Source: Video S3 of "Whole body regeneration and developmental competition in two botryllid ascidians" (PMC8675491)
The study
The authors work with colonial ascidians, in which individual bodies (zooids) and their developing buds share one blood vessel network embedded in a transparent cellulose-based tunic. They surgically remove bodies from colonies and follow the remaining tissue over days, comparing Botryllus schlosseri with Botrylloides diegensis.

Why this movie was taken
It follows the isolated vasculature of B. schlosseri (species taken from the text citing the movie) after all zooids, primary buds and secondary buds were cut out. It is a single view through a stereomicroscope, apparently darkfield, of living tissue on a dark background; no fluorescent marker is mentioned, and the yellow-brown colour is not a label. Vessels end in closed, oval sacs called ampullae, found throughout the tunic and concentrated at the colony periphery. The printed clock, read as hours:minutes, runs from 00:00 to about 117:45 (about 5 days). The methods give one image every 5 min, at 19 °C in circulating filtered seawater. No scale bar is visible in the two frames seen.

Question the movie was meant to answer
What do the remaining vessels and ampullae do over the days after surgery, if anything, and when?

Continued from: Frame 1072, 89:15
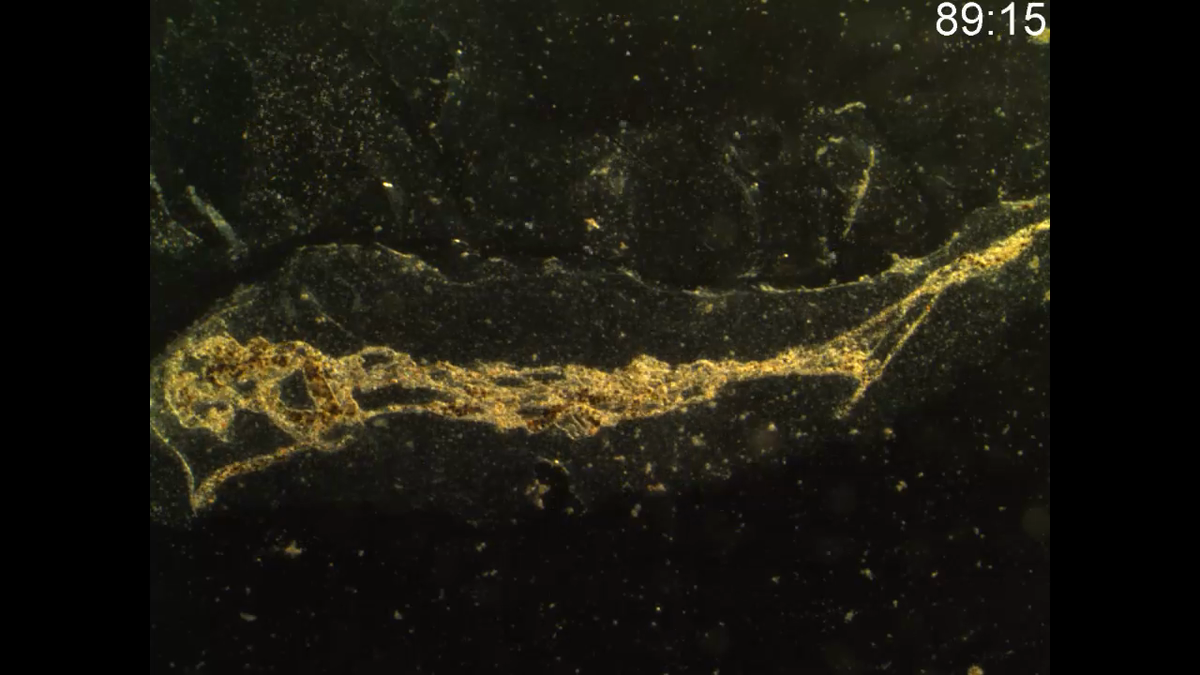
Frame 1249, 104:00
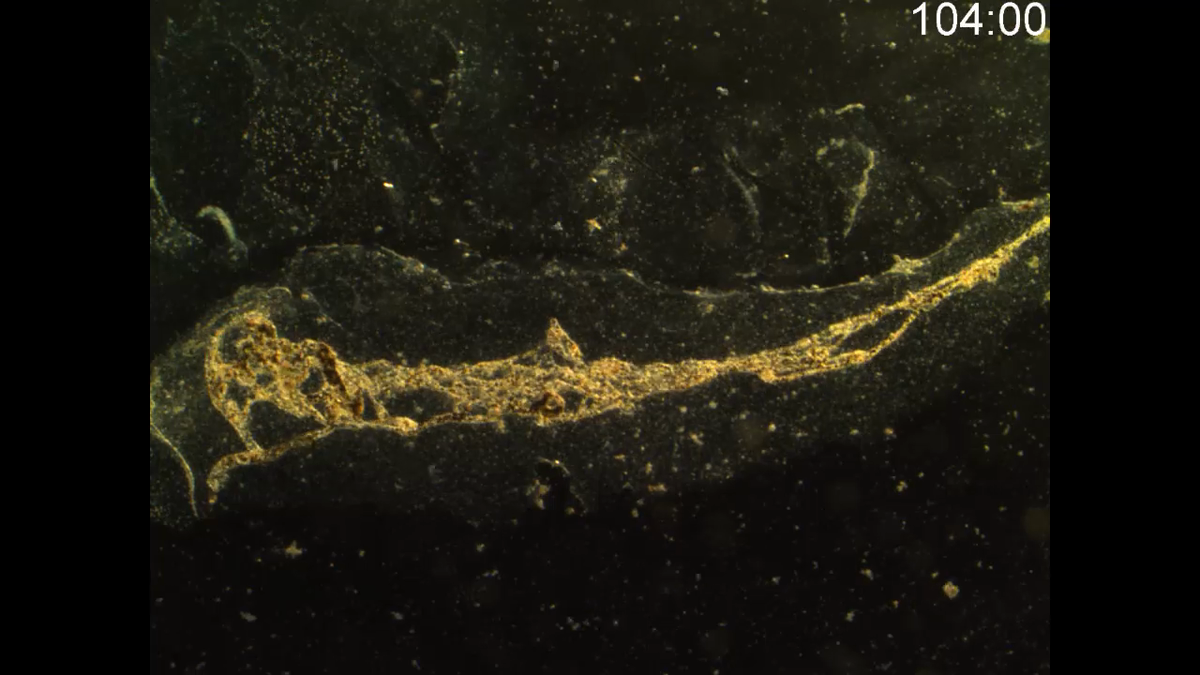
The vessel network keeps shortening into a cord, and its end opposite the flank now pulls inward. There the dense mass draws steadily toward the center, and the outlying finger's tip moves off the thin tunic line between about 94:15 and 96:45. The line stays put, so the finger was not visibly tethered; contraction of the vessel epithelium would explain its withdrawal. A lobe of the mass meets the finger by about 99:00, enclosing tunic in a loop, though an open lumen is unproven. A small granular bulb also forms on the lower tube and persists.

Dark material now gathers in discrete bodies. Opposite the flank, one tube segment becomes an opaque rod, clearest around 94:15–101:15. In the center, the emptied ampullar loop is drawn in and rounds into a small ring with a dark rim. Its origin makes a collapsed ampulla likelier than a bud vesicle. Packed pigment cells or debris-laden phagocytes could darken both.

A pointed projection rises toward the cut side from about 94:15 and keeps growing, so local extension continues on day five. Toward the tapered flank, the spike curls back by 91:45 and folds into a loop that narrows as its tubes align. No spill of contents is seen, and no bud is recognizable.

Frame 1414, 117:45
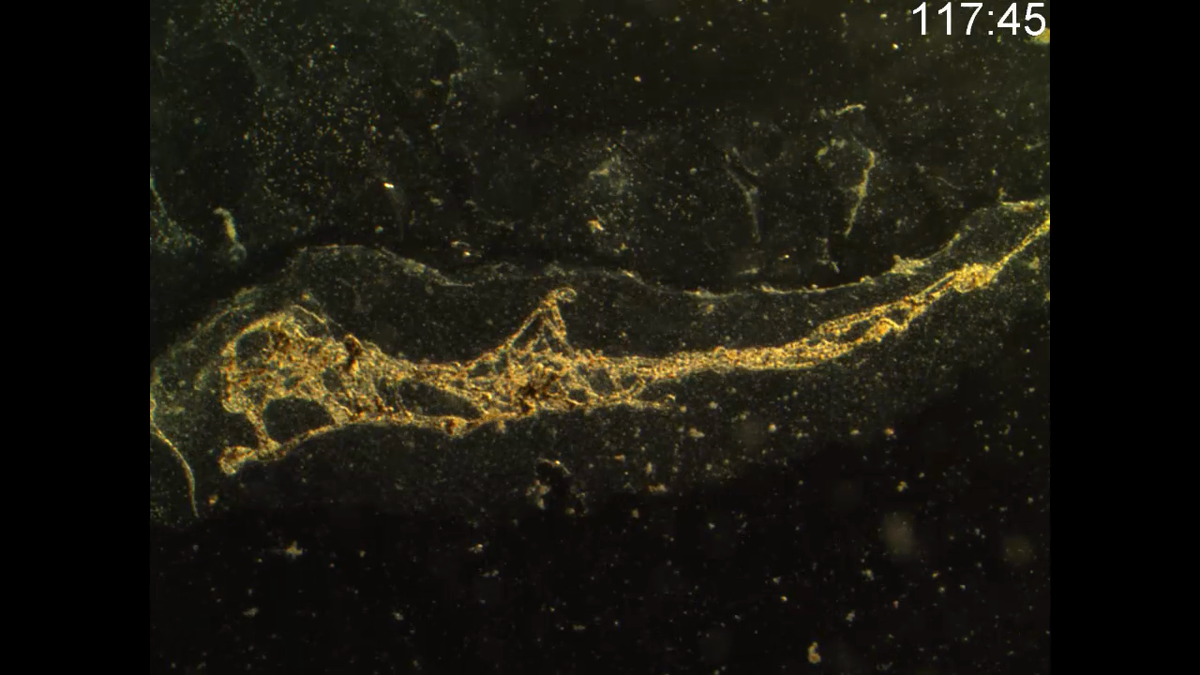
The vessel network ends day five still remodelling, but its center now opens from a dense cord into a lattice. The projection I noted rises until about 110:45, then mostly stops; gaps widen beneath it into a tent of thin strands, and its tip later hooks over. On the marginal side, a slender blind tip sprouts by about 108:30 and creeps toward the tapered flank. Epithelial extension probably drives both, while the gaps may be tunic exposed as tubes are stretched and emptied; early wall breakdown is also possible.

Contraction continues at both ends. Opposite the flank, the finger withdraws and rounds into a knob, and the dense mass shifts inward beside pale, nearly empty outlines. Toward the flank, paired tubes nearly close together, leaving a compact node on a single thin cord.

So the vessels contract, reconnect and sprout for days without a heart, yet shrink overall. No bud is recognizable, though this view could miss a very early one.

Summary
In *Botryllus*, a shared epithelial vessel network carries blood between zooids and ends in blind, contractile ampullae. With every heart removed, this remnant probably moves its hemocytes by wall contraction. The network first contracted: by 02:45 ampullae were withdrawing and connecting tubes shortening, and by 09:30–14:30 they formed a packed band. It then reopened. From about 17:15 to 30:30, ampullae separated and advanced on slender stalks, passing their starting line after about 24:00, so this was more than elastic recoil. From about 31:00 to 55:30, vessels changed contacts, sprouted and withdrew blind ends, and shifted stored contents, while one marginal ampulla lengthened on a thin neck. After about 60:00, tubes pulled taut and sacs slimmed; projected vessel area fell by about a fifth, mostly after 76:30. By 89:15 a dense cord dominated, yet local tips still extended. At 117:45 it was a compact lattice joined to a thin cord, largely without plump ampullae. Tunic landmarks stayed nearly still, so the vessels themselves moved.

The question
The remaining vessels neither stay passive nor collapse at once. They contract within hours, re-extend from about 17 to 30 hours, rearrange through day three, then condense while still sprouting on day five. Compare 00:00, 14:30, 30:30, 55:30 and 117:45. Companion movies help with cause. An uncut colony (Video S1) keeps plump, spaced marginal ampullae for a week, while another operated colony (Video S4) also crowds by about 9 hours, re-extends by about 31 and is thread-like by about 52. Surgery is therefore the likely trigger, though these are single colonies. In Video S4 a surviving bud becomes a large, growing body; nothing like it appears here, although an early vesicle could be hidden in dense tissue. In other work, new *B. schlosseri* bodies began from leftover fragments that moved to the vessels (PMC8882763); here the most conspicuous leftover clump stalled and broke up at about 37:00–41:15. Later regeneration is untested. Flow, lumen fusion and cell death cannot be judged here, but Video S2 shows blood cells streaming through vessels 24 hours after surgery.

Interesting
First, distinct ampullae largely disappear by 117:45, leaving narrow strands. The epithelium may lose ampullar character, or the sacs may simply empty. In young colonies, blocking collagen crosslinking also makes the vessels regress, through cell extrusion and death (PMC8060491), so loss of matrix grip is a further possibility. The shape change is clear; its cause is uncertain. Ampullar markers, actin and collagen staining and injected dye would help separate these.

Second, neighbouring ampullae behave differently, and two blind tubes grow in opposite directions from the shrinking center, one contacting the network by about 78:00 while the other is drawn back. This suggests local control and active epithelial extension, with moderate confidence; residual blood pressure could contribute. Faster imaging, dye tracing across the contact, and local inhibition of actin or myosin would test movement and anastomosis.

Third, dark bodies gather late: an opaque rod and a dark-rimmed ring by about 94:15–96:45, then clumps in the lattice at 117:45. The ring came from an emptied ampullar loop, so it is probably not a bud. The bodies could be pigment cells concentrated by shrinkage, or phagocytes loaded with dying cells; their identity is a guess. Histology, phagocyte labelling and cell-death staining over time could decide, and would show whether regression has begun.

